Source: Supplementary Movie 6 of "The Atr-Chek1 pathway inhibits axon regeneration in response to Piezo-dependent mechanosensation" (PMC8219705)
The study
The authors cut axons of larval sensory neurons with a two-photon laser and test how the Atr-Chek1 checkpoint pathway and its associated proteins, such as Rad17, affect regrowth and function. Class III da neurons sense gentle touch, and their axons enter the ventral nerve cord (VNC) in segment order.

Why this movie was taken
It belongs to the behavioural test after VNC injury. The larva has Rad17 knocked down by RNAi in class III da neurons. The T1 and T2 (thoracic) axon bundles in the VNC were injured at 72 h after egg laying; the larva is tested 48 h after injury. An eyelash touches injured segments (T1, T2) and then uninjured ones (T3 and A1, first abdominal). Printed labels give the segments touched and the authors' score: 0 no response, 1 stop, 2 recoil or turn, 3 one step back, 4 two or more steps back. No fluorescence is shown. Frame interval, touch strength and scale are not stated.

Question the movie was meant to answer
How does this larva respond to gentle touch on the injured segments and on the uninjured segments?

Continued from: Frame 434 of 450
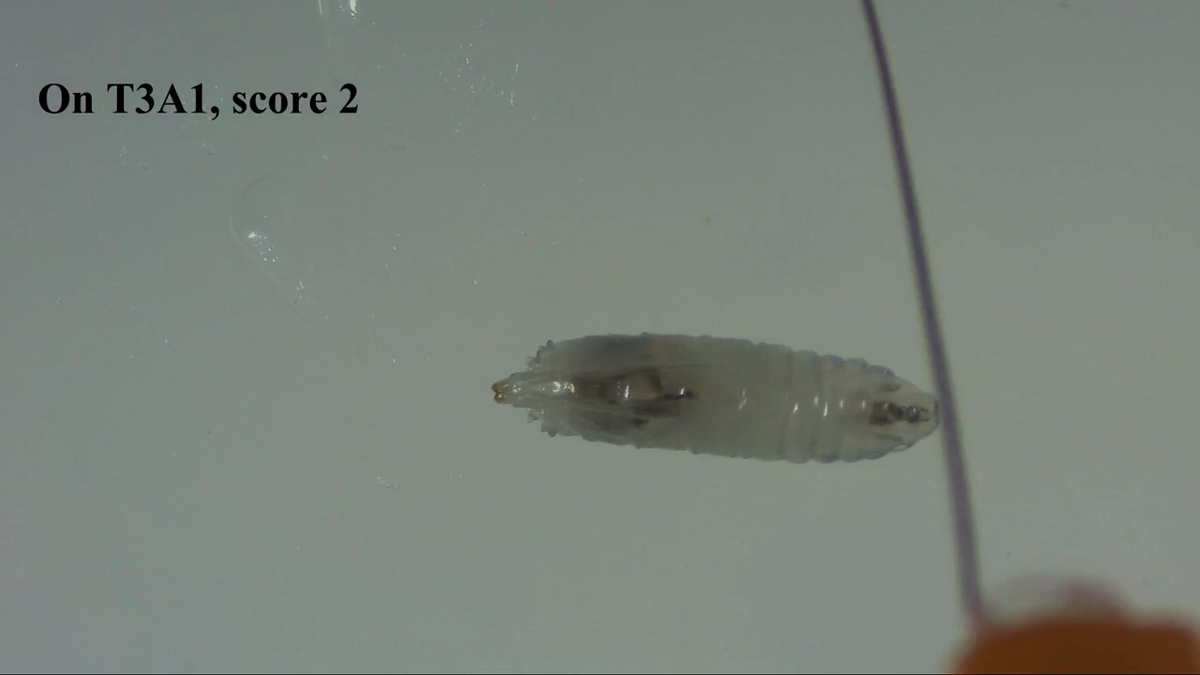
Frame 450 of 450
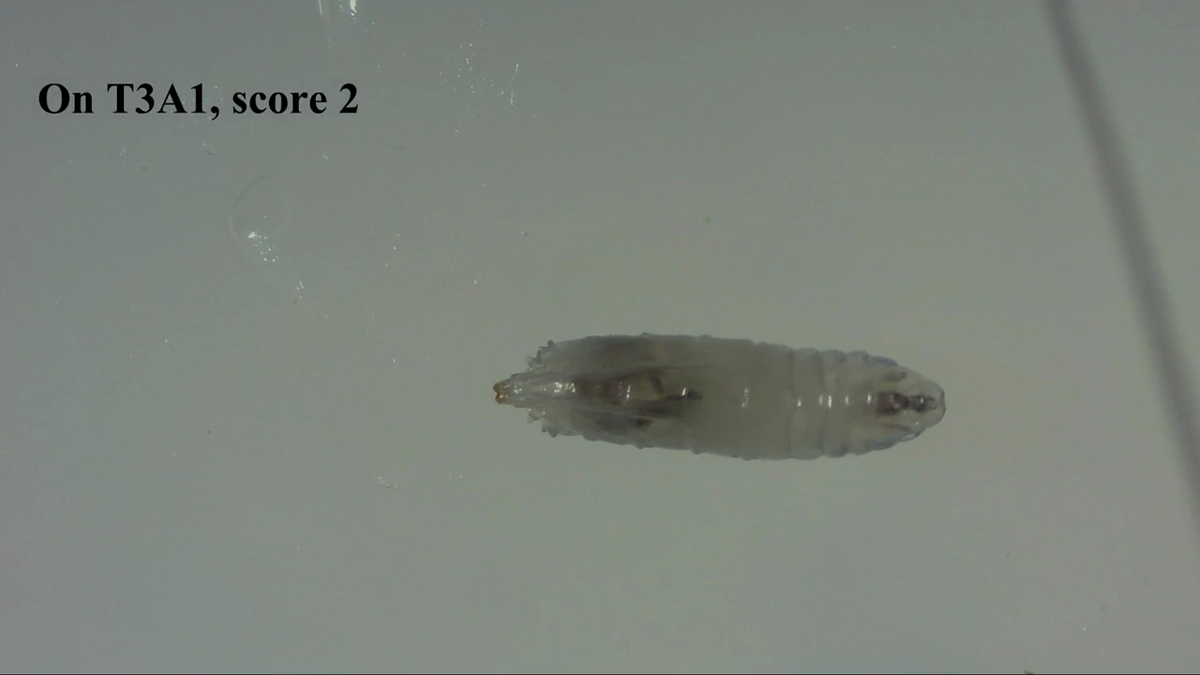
The larva ends its recoil in a pause. As the eyelash pulls away, the head and mouth hooks ease forward by only one to two percent of body length, mostly at first, while the tail, gut contents and trunk folds hold their places. No second contraction, backward step or new forward stride follows, so this response stays at recoil, as score 2 requires. The slow re-extension is probably anterior muscle relaxing while internal pressure refills the thorax. The stillness fits lingering suppression of crawling, but the clip ends too soon to show how long it lasts.

Overall, both touches ended in a recoil and a pause, but the recoils differ in form. Touch at T3/A1 shortened the front, with the head back by nearly a quarter of body length and the tail by about seven percent. Touch around T1/T2 moved both ends back by about eight to nine percent, with little net shortening.

The equal scores fit restored T1/T2 input after Rad17 knockdown but do not prove it. In a companion clip of another Rad17-knockdown larva 8 h after injury, the eyelash also lay across the head region, yet the animal kept crawling and scored 0 on T1/T2. That makes head contact alone a weaker explanation here, but spared axons remain possible, and one larva per clip cannot show that knockdown caused recovery.

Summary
In gentle touch, class III da neurons in the body wall send spikes into the VNC, where circuits can interrupt crawling and trigger withdrawal. In other work, ablating them largely abolishes backward movement evoked by an eyelash (PMC7605633). This larva's T1/T2 bundles were cut 48 h earlier, with Rad17 knocked down in these neurons; T3/A1 input was left intact. Times are frame numbers, because the frame interval is not given and many frames are repeats.

Before contact (1–27) the larva began a forward stride and swung its head. The eyelash met or overlapped the head by 71, crossed the anterior thorax near 81 and slid to the mouthparts by 87; crawling stalled as the stride ended, then resumed. A second touch, over the head and probably T1 (by 143), was followed by hook withdrawal and a rearward shift of head and tail (149–168), then a pause to 210.

After a cut at 212, the larva crawled forward toward the eyelash (212–266). The dish was then shifted (267–287), and the larva crawled on beneath the hair with its head swinging (280–377). Firm touch behind the anterior spiracles was followed by further head extension, then a strong recoil (396–420) and a pause to 450.

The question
The larva recoiled without a full backward step in both tests, consistent with the printed scores of 2. On T1/T2 the head and tail moved back by about eight to nine percent of body length, then the larva paused (149–210). That is less than half of what the tail gains in one of its forward strides. On T3/A1 the head pulled back by nearly a quarter of body length and the tail by about seven percent, then the larva paused (396–450).

The movie answers the question partly. The T3/A1 response is clear, and the hair visibly bends where it presses on the body. The T1/T2 response is weaker evidence, since the hair lay mainly on the head and T1, although the recoil began before the hair moved. Two companion clips show what a failed response looks like: another Rad17-knockdown larva at 8 h after injury and a wild-type larva at 48 h both kept crawling with the hair over the head region, and both scored 0 on T1/T2 but 2 on T3/A1. Against these, head contact alone is a weaker explanation for the recoil here. Restored input is likely the authors' reading but remains unproven: spared axons are an alternative, each clip is a single larva, and no axon image is shown.

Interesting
1. Equal scores cover recoils of different form. After T1/T2 touch both ends shifted back by similar amounts with little net shortening; after T3/A1 touch the front folded up and the head moved about three times as far as the tail. Restored input might be partial, or touch force, site and stride phase may differ. Confidence in the difference is fairly high, in its cause low. Test with calibrated force, measured displacement and calcium imaging of class III terminals.

2. Touch did not stop the stride at once: the head extended further under the hair in both tests (143–147, 377–391), and withdrawal began only once the tail had stopped advancing. Stride phase may gate the reflex, or the early contact may have been too light. Confidence is low to moderate. Test by optogenetically activating class III neurons at defined stride phases.

3. After T1/T2 touch, the tail kept drifting rearward by two to three percent of body length once the hair had left (158–168). This could be an aborted backward wave or passive re-extension by internal pressure. Confidence in the drift is fairly high, in its cause low. Test by imaging muscle calcium during recoil.

